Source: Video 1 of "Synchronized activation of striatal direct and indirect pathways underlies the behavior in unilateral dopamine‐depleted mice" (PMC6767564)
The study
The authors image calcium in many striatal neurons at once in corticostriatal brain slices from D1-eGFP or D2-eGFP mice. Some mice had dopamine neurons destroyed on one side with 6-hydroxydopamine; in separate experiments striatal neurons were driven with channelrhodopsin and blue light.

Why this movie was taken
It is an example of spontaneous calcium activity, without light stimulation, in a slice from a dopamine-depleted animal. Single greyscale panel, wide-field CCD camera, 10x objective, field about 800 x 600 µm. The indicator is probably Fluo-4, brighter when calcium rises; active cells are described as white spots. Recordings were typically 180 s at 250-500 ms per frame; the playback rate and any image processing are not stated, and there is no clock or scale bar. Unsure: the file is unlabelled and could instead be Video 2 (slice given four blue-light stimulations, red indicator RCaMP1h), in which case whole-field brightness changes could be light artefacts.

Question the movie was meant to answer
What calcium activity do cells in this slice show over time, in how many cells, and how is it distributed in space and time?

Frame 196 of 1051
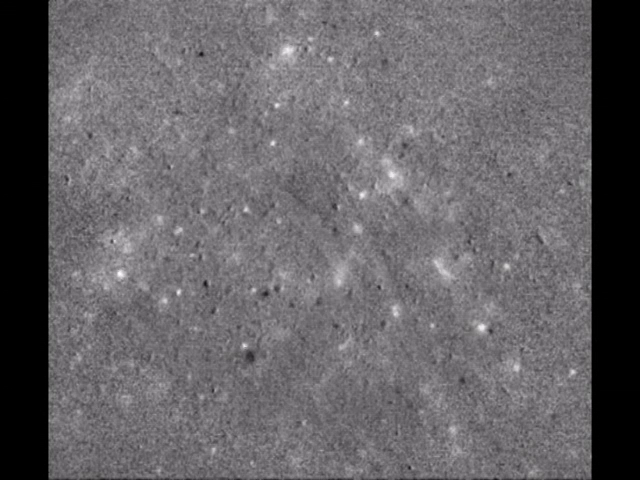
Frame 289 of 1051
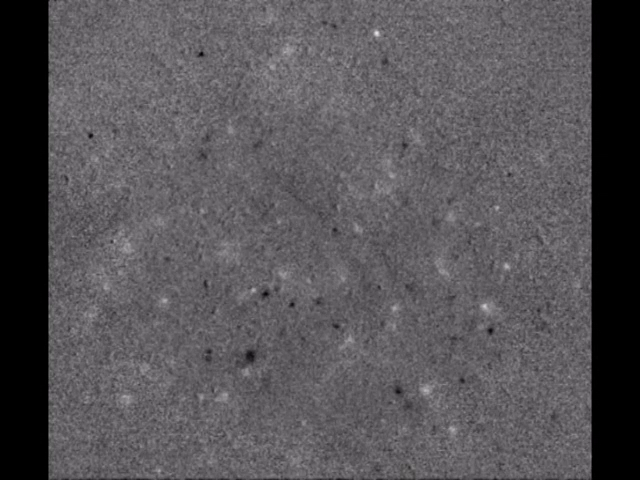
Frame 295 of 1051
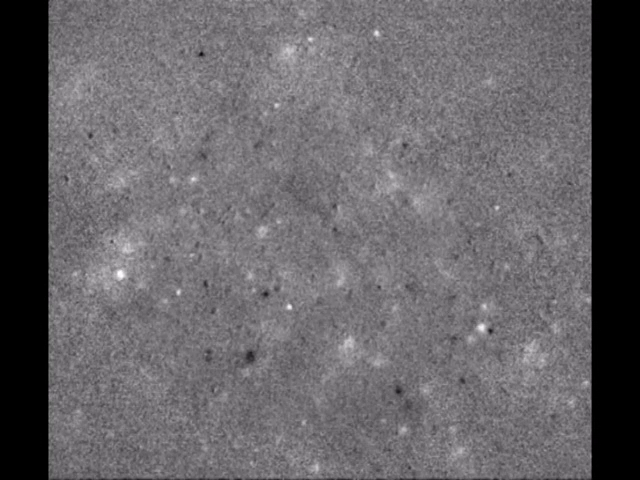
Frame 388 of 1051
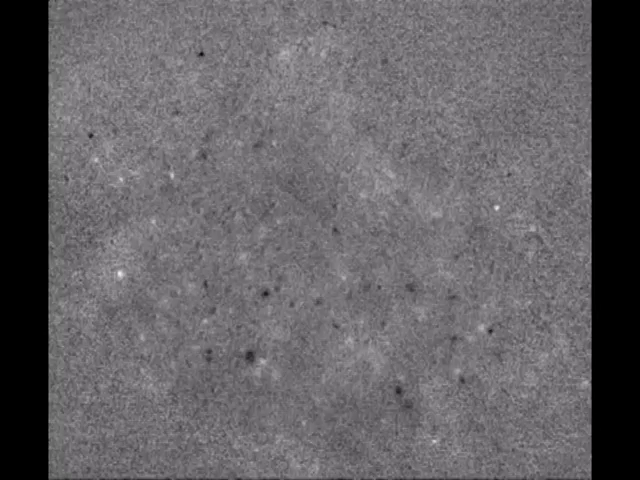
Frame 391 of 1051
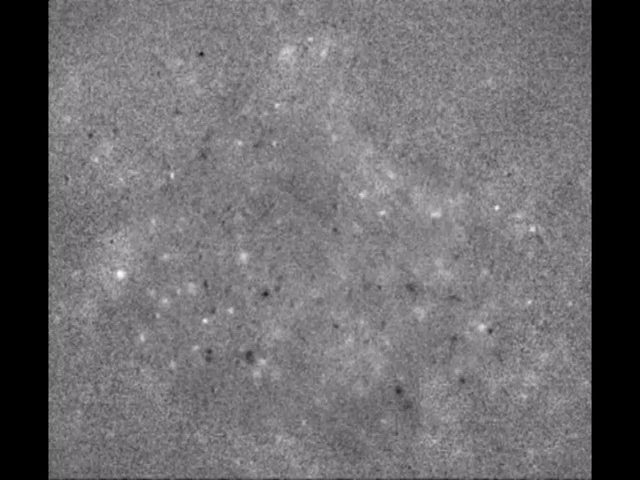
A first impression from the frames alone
The second clip carries a negative imprint of the ensemble driven in the first. Seen: the oblique dark patch that deepens between trains (768-832, 896-937, 999-1039) overlies the brightest hazy cluster of the first response (196-253), and the right-hand responder is also dark there. Some dark spots farther right lie close to the row of small cells bright at 408-484. Dark spots are dense on the right and sparse on the left. The patch lightens at each train, which simple bleaching would not do. Inference: neuropil and cells strongly driven by continuous light were still raised when the second starting image was taken and cleared during the second clip. Activity history would then persist regionally for longer than the gap between recordings, and second-clip counts would be biased against the cells most active in the first.

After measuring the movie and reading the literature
A few strong responders later look dark
In one brain slice, the four regional hot spots that answered the first light train most strongly, and some single cells, look darker than their surroundings in the next clip, but most other responding places do not, so the imprint is partial and its cause is untested.

The movie is Video 2: four continuous blue-light trains, then four 14 Hz trains. Each clip is shown relative to its own start, so "dark" means fallen, or left behind by a rising field. What would decide the cause, reversed order, an unstimulated first clip, raw fluorescence, cannot be run here. This is one slice.

Seen: the clips register to 0-2 pixels and the dark oblique band lies on the brightest hazy cluster of the first response. The four strongest of 46 response-1 hot spots are all darker than their surroundings in clip 2, before its first train and after it. Once edge pairs and spots already dark in clip 1 are removed, 14 of 35 dark spots lie on strong response-1 pixels against 5.2 expected; away from the band it is still 11 of 30 (p 0.003; a check, uncorrected for multiple tests). In the reverse direction 1 of 34 clip-2 hot spots is dark in clip 1, against 13 of 46 forward, although reverse dark-spot overlap (6 of 20) is not clearly lower. A partial imprint is therefore there.

It is not an imprint of the whole ensemble. Hot spots ranked 5-7 are bright after train 1; only 13 of 46 are clearly dark; response strength does not rank darkness (rho -0.08, p 0.58); and the pixel correlation vanishes without the band. Dark spots are only slightly commoner on the right (21 of 35). Much of the deepening is relative: band sites fall at most 7.5 grey below their start before train 1 (three of four sites), then stay above it while the field climbs further, though they also fall faster than the field after train 1.

The best reading is a baseline effect: some strong responders were raised in the starting image and relaxed. Whether the continuous trains raised them is untested. For that: similar decay times and a right-hand region whose residual (+7.1) matches its later fall (-7.9). Against: the left region ended higher (+19.1) and did not darken; places most raised at the end of clip 1 are brighter in clip 2; the band's residual looks too small; and the paper randomised the order. Spontaneous slow striatal events are a live alternative, and Video 1 shows dark spots without stimulation. Bleaching is unlikely. Drift explains many of the fine spots.

The paper uses the first four frames as baseline and shows a reset between conditions in Fig 5c but, in what I read, does not discuss dark cells or carry-over. The principle is known; the case is new and small. Any under-count of cells in the pulsed condition was not measured.

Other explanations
R1. Undisplayed or spontaneous activity raised the same easily excited cells at the clip-2 start (about 25%). For: striatal slow events last up to 300 s (PMC6927941); Video 1 shows dark spots without stimulation. Against: no frame shows it; overlap with response 1 must then come from the same cells being active in both.
R2. Regional staircase only: the band fails to gain brightness that left and centre gain, with no raised baseline (about 20%). For: all band sites are above their start after train 1. Against: 3 of 4 band sites fall before train 1, and after train 1 they fall faster than the field.
R3. Drift or focus (about 10% for the band; main cause of unscreened fine spots). For: shared drift map, edge pairs. Against: screened spots still overlap response 1; band is broad and smooth in time.
R4. Bleaching by imaging light (under 5%). Against: band mask flat in clip 1 pre-window (-0.1).
R5. Blue-light photoswitching or autofluorescence as source of the staircase (untested). PMC3586699 reports no photoswitching for RCaMP but a small blue-light autofluorescence rise; neither makes a local dark imprint.
Response fatigue of the band is not a separate clip-2 effect: band-2 step was about 92 at train 1, then 25, 41, 16 in clip 1 and 24, 33, 34 in clip 2.

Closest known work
Nearest: PMC7815594 (opened, passages), Calcium Imaging and the Curse of Negativity. Same: cells with a raised baseline give negative signals when activity falls, and positive-only analysis misses them. Differs: tonic cells and inhibition, algorithms, no repeated light-driven recordings. Left as new: only the case, a partial overlap between strong first-clip responders and dark places in a later, re-referenced clip of one striatal slice.
PMC8032960 (opened, only the abstract passage returned): F0 method changes results.
PMC6927941 (opened, passages): slow striatal calcium events up to 300 s; possible source of a raised start.
PMC3586699 (opened, passages): RCaMP1h bleaching and lack of photoswitching.
PMC3893197 (not opened; abstract): slow striatal oscillations.
Searches on carry-over and undershoot found nothing closer.

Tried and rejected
My first conclusion, that there is no imprint beyond relative brightness and drift, was too strong: drift-screened spots and the four strongest hot spots overlap response 1, also off the band.
Fine-scale correlations with large z (q vs r4 -0.28, z -18) are dominated by drift edges and not used. Post-train falls vs response 1 (-0.58) only show the same cells respond in both clips. The band mask of a check was chosen on clip-2 darkness, so a check repeats it with regions chosen from clip 1. The 47 hot spots of a check contained one duplicate; a check uses 46. Noise maps did not single out the band.

